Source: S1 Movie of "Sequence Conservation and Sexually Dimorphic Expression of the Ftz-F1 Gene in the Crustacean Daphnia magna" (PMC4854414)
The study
The authors clone the Daphnia magna version of Ftz-F1, an orphan nuclear receptor gene, measure its expression in male and female embryos, and inject siRNA into freshly ovulated eggs to reduce its function.

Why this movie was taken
It is part of the RNA interference experiment. All embryos come from a transgenic line expressing histone H2B fused to GFP (green) ubiquitously under the EF1α-1 promoter, so nuclei are labelled. One field shows four embryos: the top one, labelled "Control", was not injected; the other three were injected with Ftz-F1 siRNA. Which of the two siRNAs was used, and the sex of the embryos, are not stated. Fluorescence time-lapse; injected eggs were incubated at 23°C. The printed clock (hours:minutes, time after ovulation) runs from 03:00 to 20:00, about 10 min per frame if evenly spaced; the caption says 3–30 h. No scale bar.

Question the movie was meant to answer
Does injecting Ftz-F1 siRNA change how the embryos develop compared with the non-injected one, and if so, when and in what way?

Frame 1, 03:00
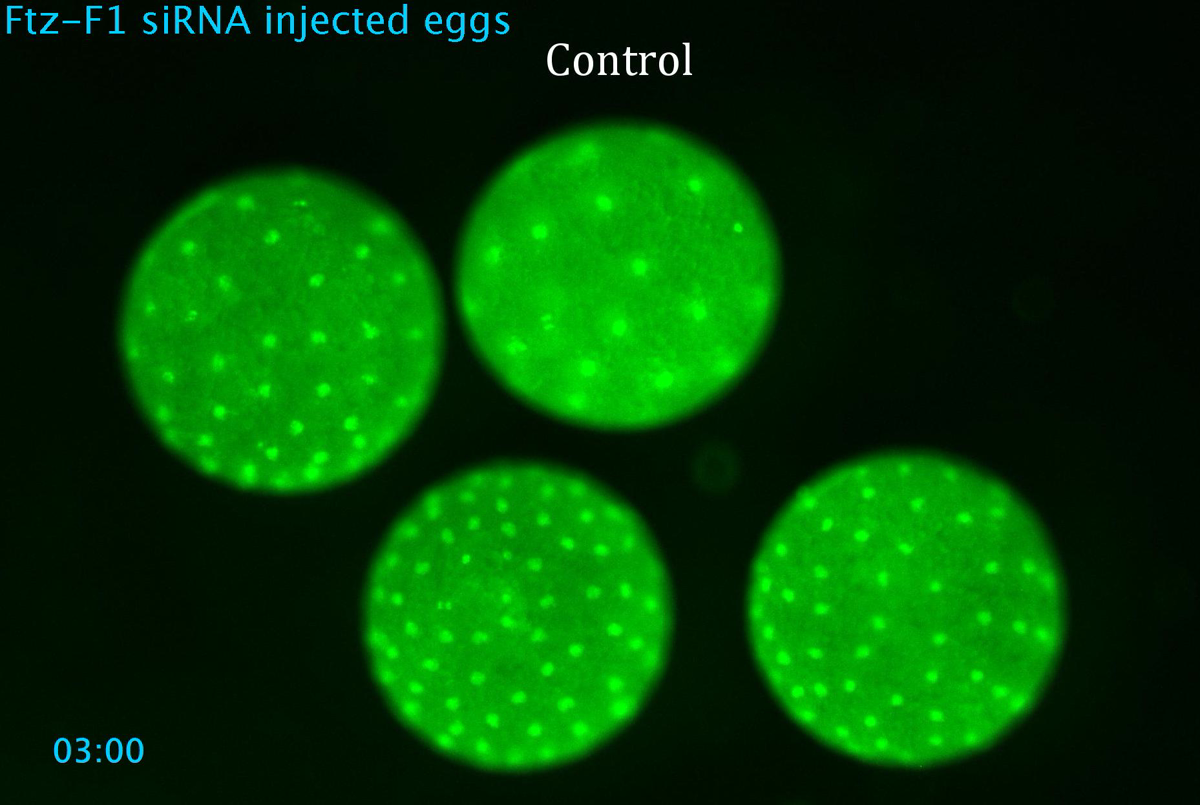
These are four *Daphnia magna* eggs in early cleavage, when a yolk-rich egg multiplies its nuclei rapidly without growing. In *Daphnia*, the nuclei divide and spread to the egg surface, where they form a blastoderm; gastrulation, germ band formation, segmentation and limb budding normally follow. H2B-GFP binds chromatin, so each bright spot is a nucleus or mitotic chromosomes. The diffuse glow is probably unincorporated, maternally supplied H2B-GFP plus yolk autofluorescence.

Ftz-F1 is a nuclear receptor that regulates transcription; in *Drosophila* it works with Ftz in segmentation and later acts in moulting. The siRNA should direct destruction of Ftz-F1 mRNA, but it cannot remove protein already loaded into the egg. A defect might therefore appear only once newly made Ftz-F1 is needed.

All three injected eggs have survived injection and are cleaving, with nuclei distributed over the visible surface and a few close doublets that may be recently separated chromosomes. The control shows only about 15–20 widely spaced nuclei, against roughly 35–55 in the injected eggs, so it is about one to two division cycles behind. Slightly later ovulation is a likelier explanation than faster cleavage caused by the siRNA, and this offset must be allowed for when comparing stages later.

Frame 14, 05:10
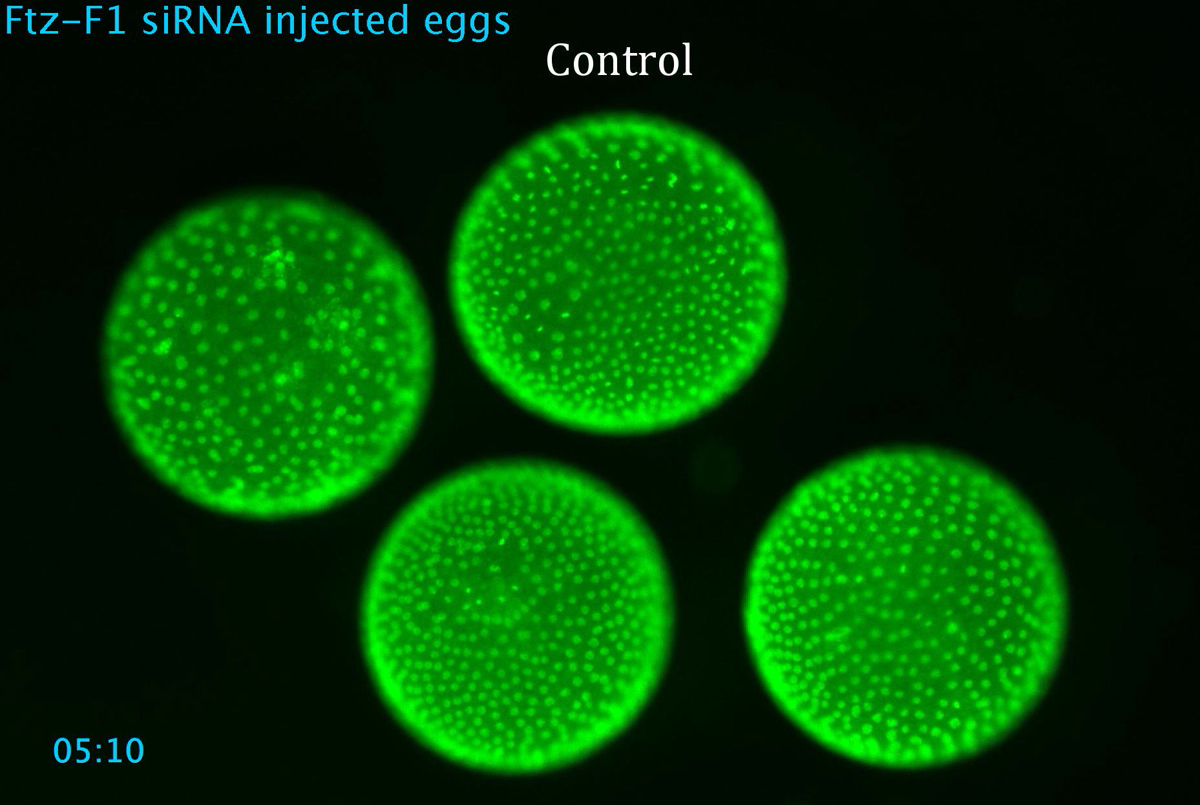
All four eggs are turning sparse cleavage nuclei into a blastoderm through rapid, partly synchronous divisions. Hundreds of smaller, closely packed nuclei now cover each visible surface, and short bright rods and doublets in the control are condensed chromosomes in mitosis. The diffuse glow has dimmed, most clearly in the control, probably because the growing mass of chromatin draws H2B-GFP out of the cytoplasm.

The control has gone through roughly four doublings and now matches or exceeds the left and right injected eggs, which managed about two to three. The control's lag noted at 03:00 is therefore no longer a fixed offset.

The left injected egg has lost its even spacing: from about 04:00 its nuclei gather in clumps and leave gaps. The lower injected egg has a smaller disordered patch in an otherwise regular blastoderm. Local injection damage is the likeliest cause, since the right injected egg looks orderly; without a mock-injected egg, an siRNA effect cannot be excluded.

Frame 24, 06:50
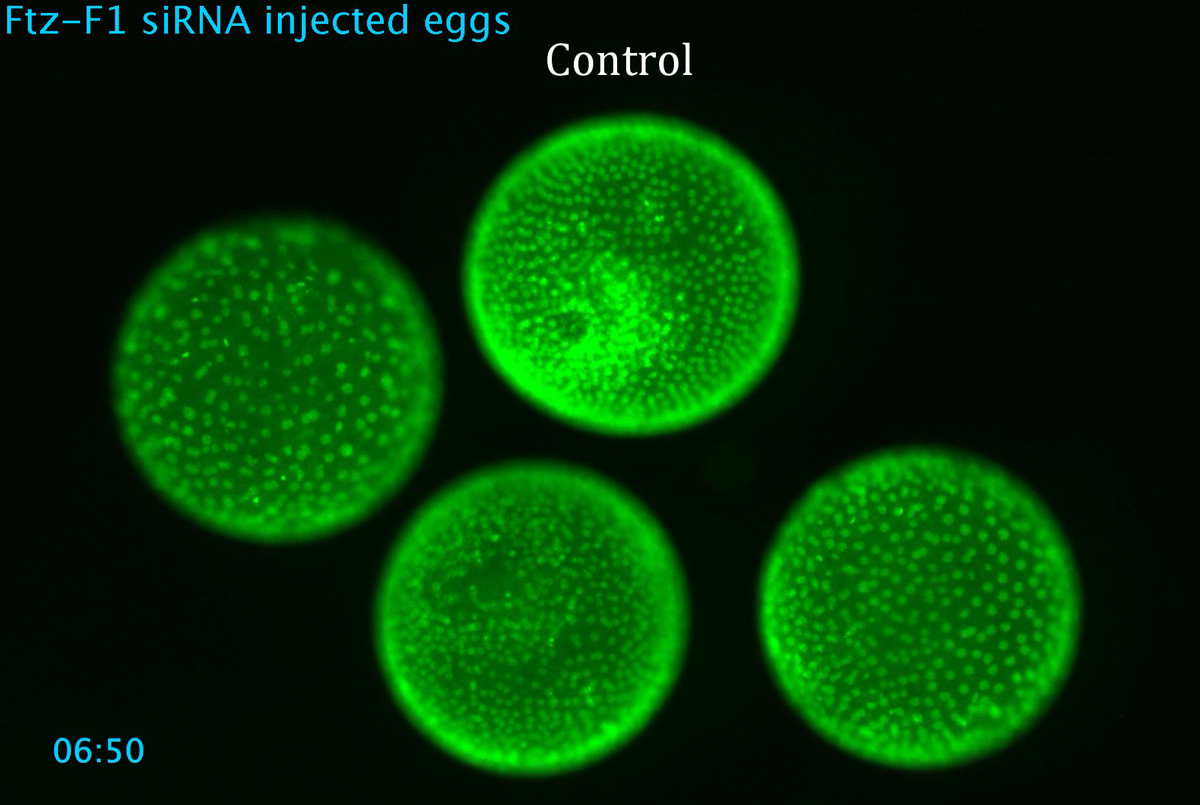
The control has begun what is probably gastrulation, when blastoderm cells converge and move inward to found the inner germ layers. Its blastoderm was evenly spaced at 05:30; around 06:00, as short bright rods marked another round of mitosis, nuclei began crowding on one side. By 06:20 they surrounded a dark spot, probably the blastopore, much like the ring-shaped gastrulation zone described for *D. magna* (PMC4108089), and the crowd then spread toward the nearby margin. The intense H2B-GFP mainly reflects tightly packed, overlapping nuclei, since nuclei outside the crowd are still about as bright as those of the right injected egg.

The lower injected egg forms a dark depression flanked by irregular nuclei from about 05:30, before the control, but never a comparable dense mass. Its patch, earlier attributed mainly to injection damage, may instead be abortive or weak gastrulation.

The left and right injected eggs are slow rather than stopped. Bright rods in the left egg from about 06:10, and close pairs in both, mark a late, incomplete round of mitosis that adds only about a fifth more visible nuclei between 05:10 and 06:30. The right egg's nuclei also crowd along one margin from about 05:50, possibly a gastrulation site seen edge-on; the left egg shows no convergence on its visible face. The left egg's clumps fade in place by 06:00 without the egg turning, so their nuclei probably sank or dispersed. Slowed division fits an siRNA effect or injection injury.

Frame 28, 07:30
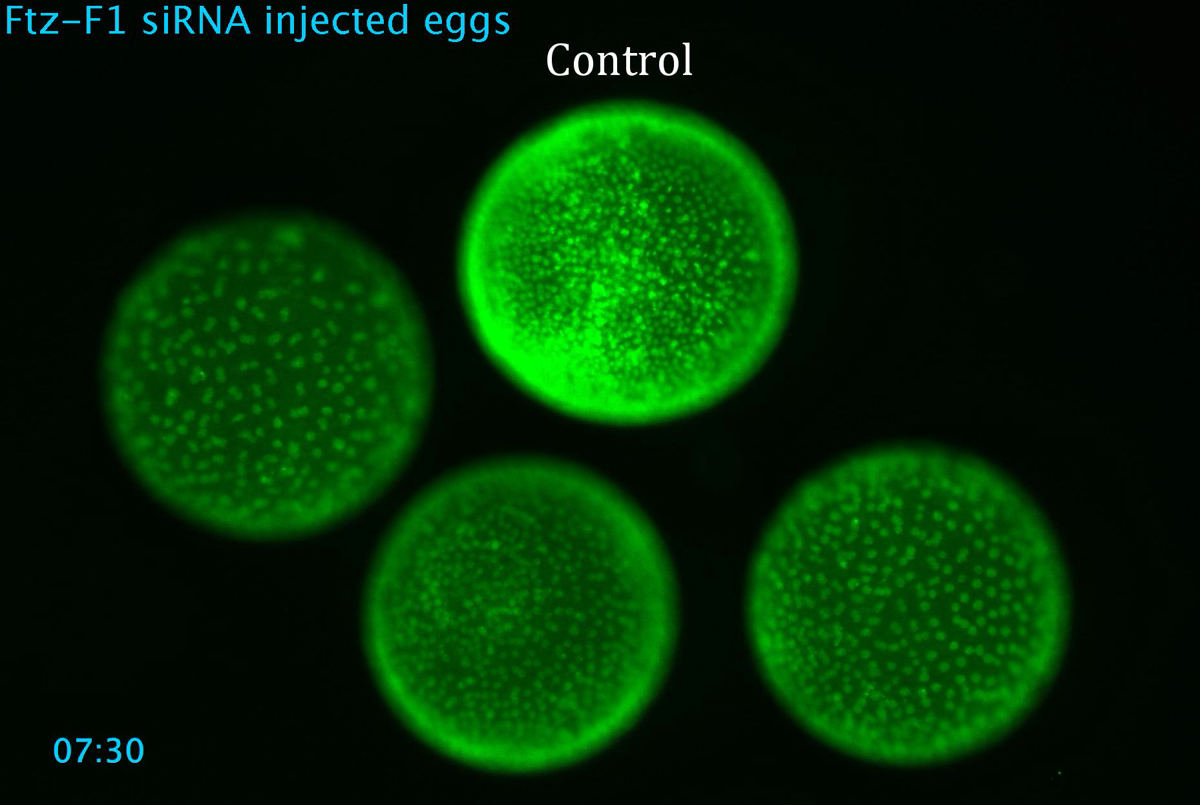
The control's gastrulation is probably passing from a local inward movement into a wider gathering of cells. The dark spot read as the blastopore is lost among nuclei by 07:00. Cells may have closed over it, as this zone normally disappears while internalised cells spread beneath the ectoderm (PMC4108089), but the plane of focus rises in all four eggs at the same moment, so its closure is not certain. By 07:10 to 07:30, a dense streak runs from the crowded margin toward the egg's middle, within a broad field of small, close-set nuclei; scattered bright rods suggest that division continues alongside cell convergence. The nuclear pattern changes greatly between frames, so the egg could also be turning.

The left and right injected eggs do not follow. After their partial round of mitosis they keep large, sparse nuclei in about the same number. The lower egg's depression gives way to a small patch of close-set nuclei, as if some cells there had gathered weakly.

The control is also pulling away in H2B-GFP: its whole-egg signal rises from about equal to the right egg's at 06:10 to 1.8 times at 07:30, and nuclei away from its crowd are now brighter than the injected eggs' nuclei. Each frame is scaled to its brightest parts, so the parallel darkening of the injected eggs need not be a real loss. The control is probably adding new H2B-GFP as well as crowding its nuclei; failed zygotic expression or injection injury could explain why the injected eggs do not.

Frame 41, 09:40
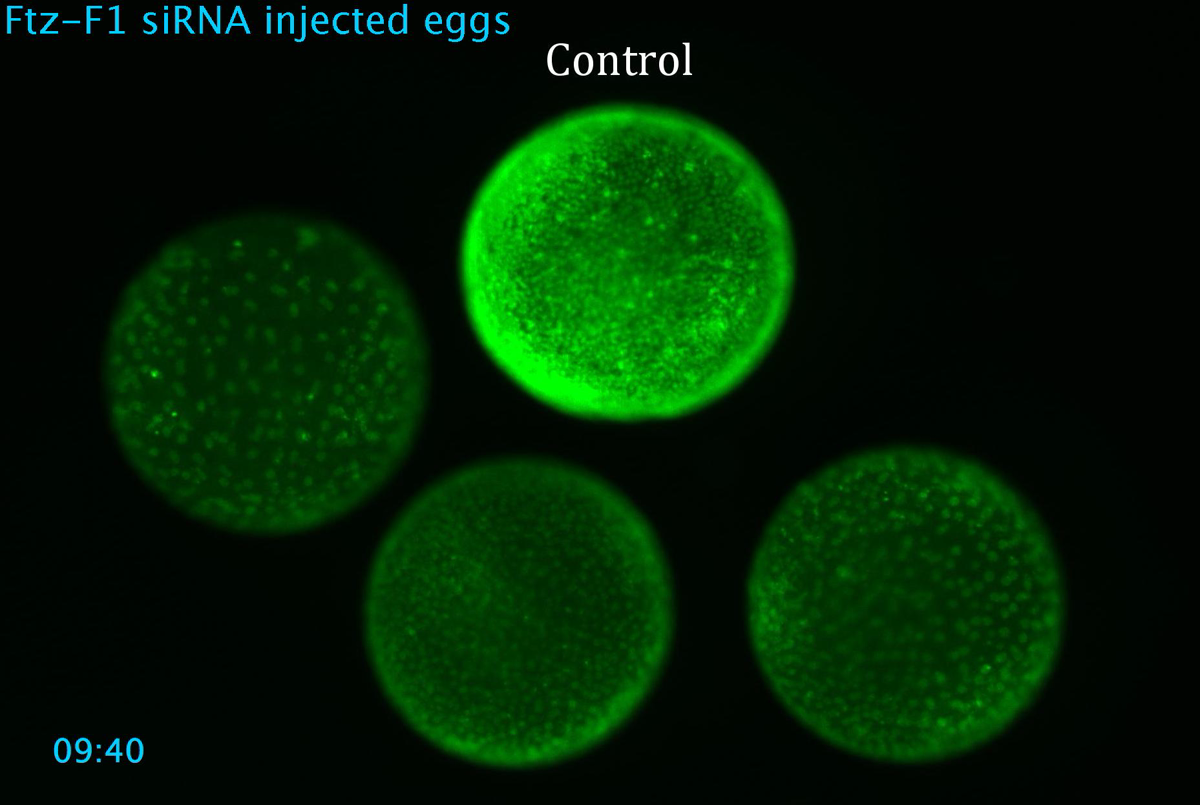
The control is probably spreading its internalised cells beneath the surface layer while that layer keeps dividing. Its streak gives way to a dense, blurred patch near the crowded side at about 08:00; the plane of focus drops toward the margins in all four eggs then, so this breakup is partly optical. From 09:00, with focus steady, the patch broadens and loses its edge, and much finer nuclei cover the surface. The blur suggests nuclei lying deeper, as expected of mesendoderm under ectoderm, though egg rotation could contribute. The control's signal reaches about 2.4 times that of the right and lower eggs by 08:50 and then levels off, as if a burst of H2B-GFP accumulation is complete.

The lower injected egg keeps nuclei about as closely spaced as at 06:00, as far as they can be resolved, so it gives no sign of continued division. Its patch nevertheless grows more distinct, from about 12% brighter than the rest of the surface at 07:30 to about 30% at 09:40. It could be a weaker version of the control's, which favours weak over wholly abortive gastrulation.

The left and right eggs remain coarse; their central nuclei look fainter mainly because focus has moved away from them. The right egg's crowded margin brightens by 09:40, again perhaps a small gastrulation mass seen edge-on. A few tiny, intense H2B-GFP points appear, most clearly in the left egg by 09:40, possibly pyknotic chromatin from dying cells, though mitosis is possible. The unequal severity could reflect siRNA dose or injection injury.

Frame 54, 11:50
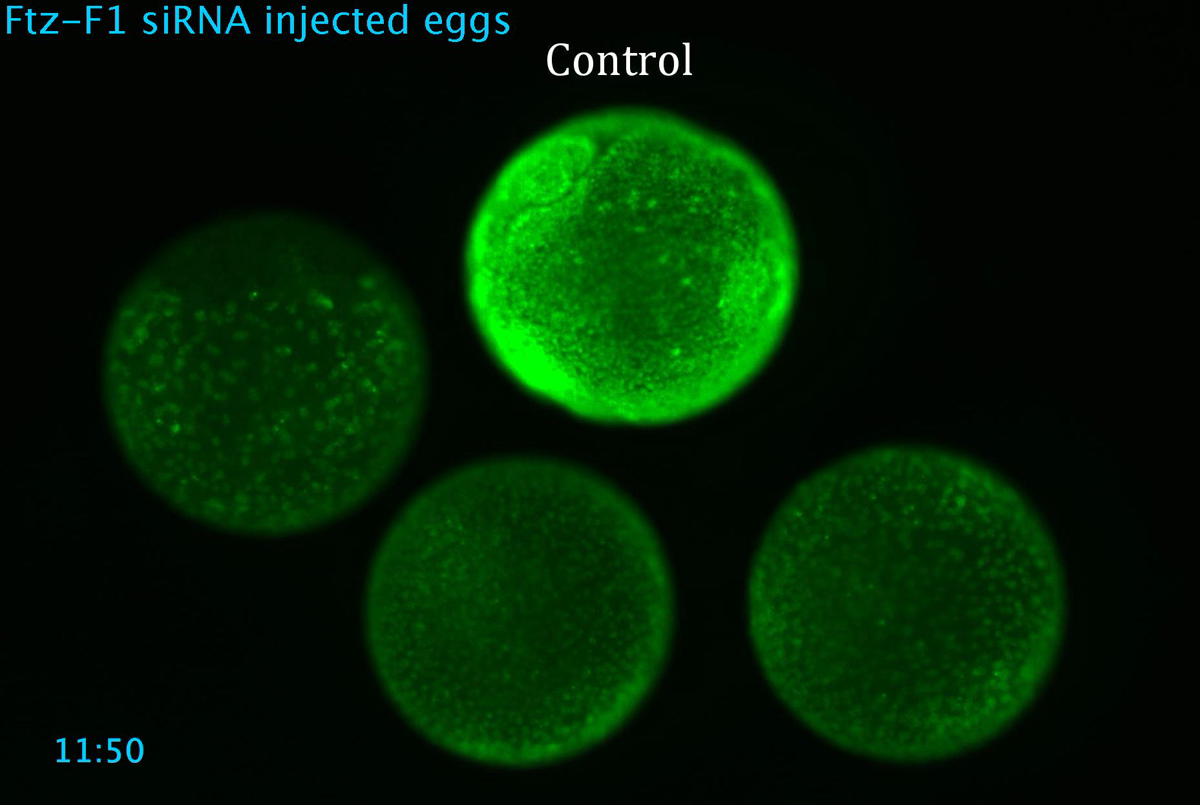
The control has moved from spreading cell layers to shaping organs. Thickened patches gather on opposite sides of a thinner central region, and from about 11:10 a groove cuts into one of them, outlining an oval lobe by 11:50. Local proliferation and epithelial folding probably drive this. The lobe could be a second-antenna bud, among the first limbs to form in *Daphnia* and expected at about this age in this reporter line (PMC3445449), or part of the head; the opposite patch, less sharply bounded, might be its partner. The thin centre probably lies over dorsal yolk. Because gastrulation occurs on the future ventral side (PMC4108089), the embryo has probably turned since its gastrulation site faced us at 06:20.

No injected egg forms a groove or lobe. The left egg loses visible nuclei from one cap, clearly by 11:10 and across nearly a quarter of its visible diameter by 11:50. Nuclei at the cap's edge move away from it while those on the far side hardly move, which points to retraction of the blastoderm, perhaps with local cell death, rather than rotation. The right egg's nuclei look smaller and less distinct, so either late division or chromatin shrinkage is possible, and its bright margin fades back. The lower egg keeps its nuclei and its patch, still about a third brighter than its surroundings, without making an organ rudiment from it. The divergence is now one of morphogenesis, still without an injection control to assign the cause.

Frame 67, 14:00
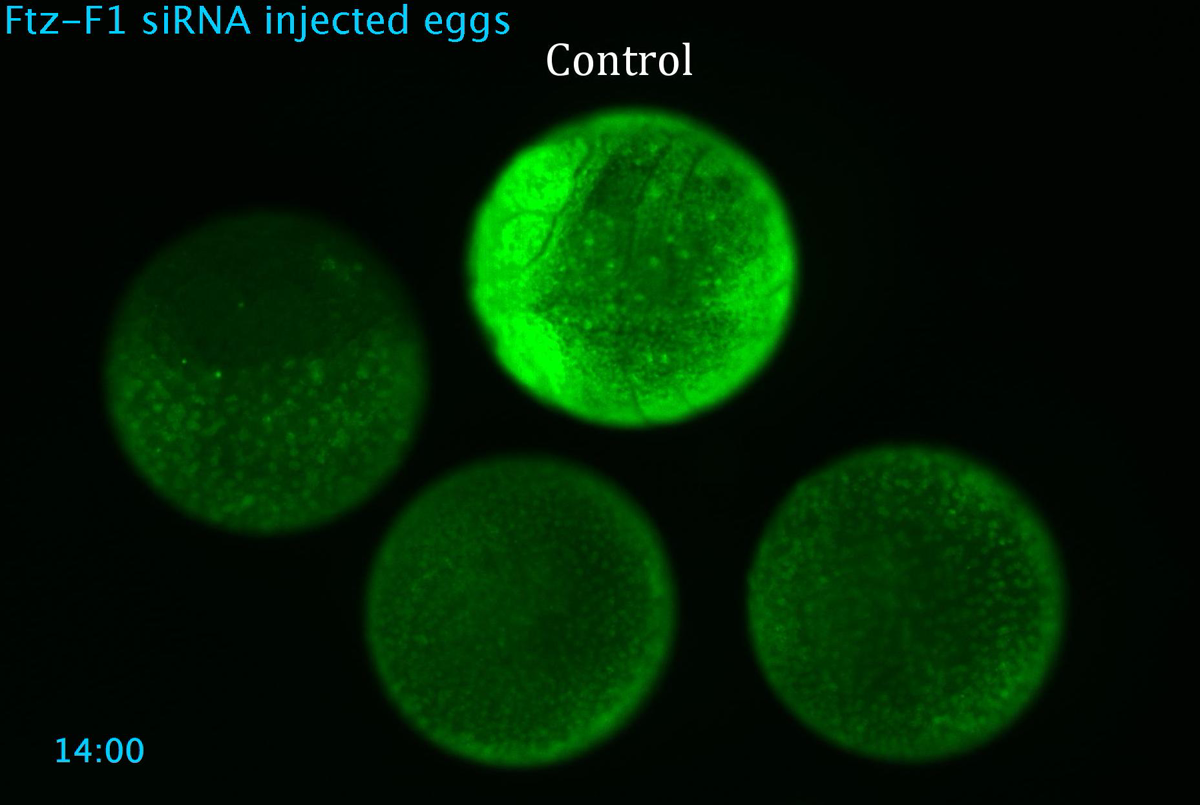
The control is building its body plan further: the groove has lengthened along the inner margin of the first lobe, and a second lobe, only faintly outlined at 11:50, is clearly set off below it by 13:00. These are probably neighbouring appendage rudiments or two branches of a second antenna, which in *D. magna* is two-branched from its first appearance (PMC4108089). Short grooves now cut the opposite thickening too, strengthening the idea of a bilateral partner. The larger, scattered nuclei in the thin centre may belong to yolk-associated cells. A fine dark line crosses this region from about 13:10, joined by a roughly parallel one and a fainter transverse one before 14:00; they could be epithelial folds or wrinkles in the egg membrane, so I would not call them segment boundaries.

The left injected egg's nucleus-free cap grows from about a quarter to nearly half of its visible diameter as the remaining nuclei crowd together. Nuclei at its edge keep moving while those on the far side stay put, and a small cluster stays stranded in the cap; both argue against simple rotation and favour retraction of the blastoderm, perhaps with cell death. The right and lower eggs barely change: their nuclei persist, but no organ rudiments form.

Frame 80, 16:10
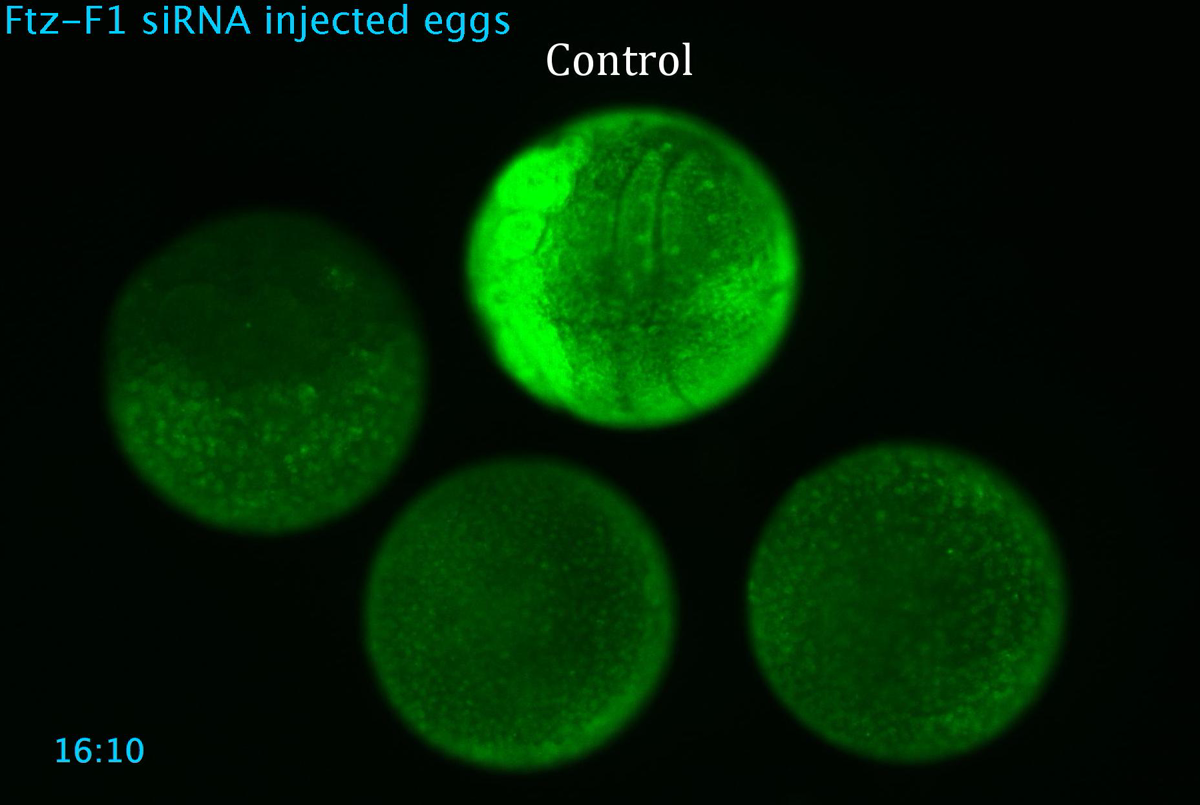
The control is condensing its thickened tissue into more distinct rudiments while the epithelium over the yolk stays thin. The two lobes round up and become brighter and more sharply set off from the thin region, and the tissue below them develops a gently scalloped outer edge by 16:10. This probably reflects continued proliferation and folding into a series of limb buds seen in profile, though a slight roll of the egg could also expose them; in this line, second antennae and thoracic limbs are expected by about 15 h (PMC7546464). The opposite thickening stays broad and diffuse, so calling it a bilateral partner remains tentative. Two parallel furrows deepen and persist across the thin region, while the transverse seam is crispest around 14:30 and then weakens. Persistence of the two furrows favours tissue folds over transient membrane wrinkles, but their identity is unclear. Fewer large, scattered nuclei are visible there, perhaps because they sank or were covered.

The left injected egg's nuclear edge retreats slightly further and stops at about half the visible diameter by 15:30, while its remaining nuclei clump, consistent with slow blastoderm deterioration. The right egg stays essentially unchanged and the lower egg's patch slowly fades. With no organ rudiment some nine hours after the control gastrulated, this looks like arrest rather than delay.

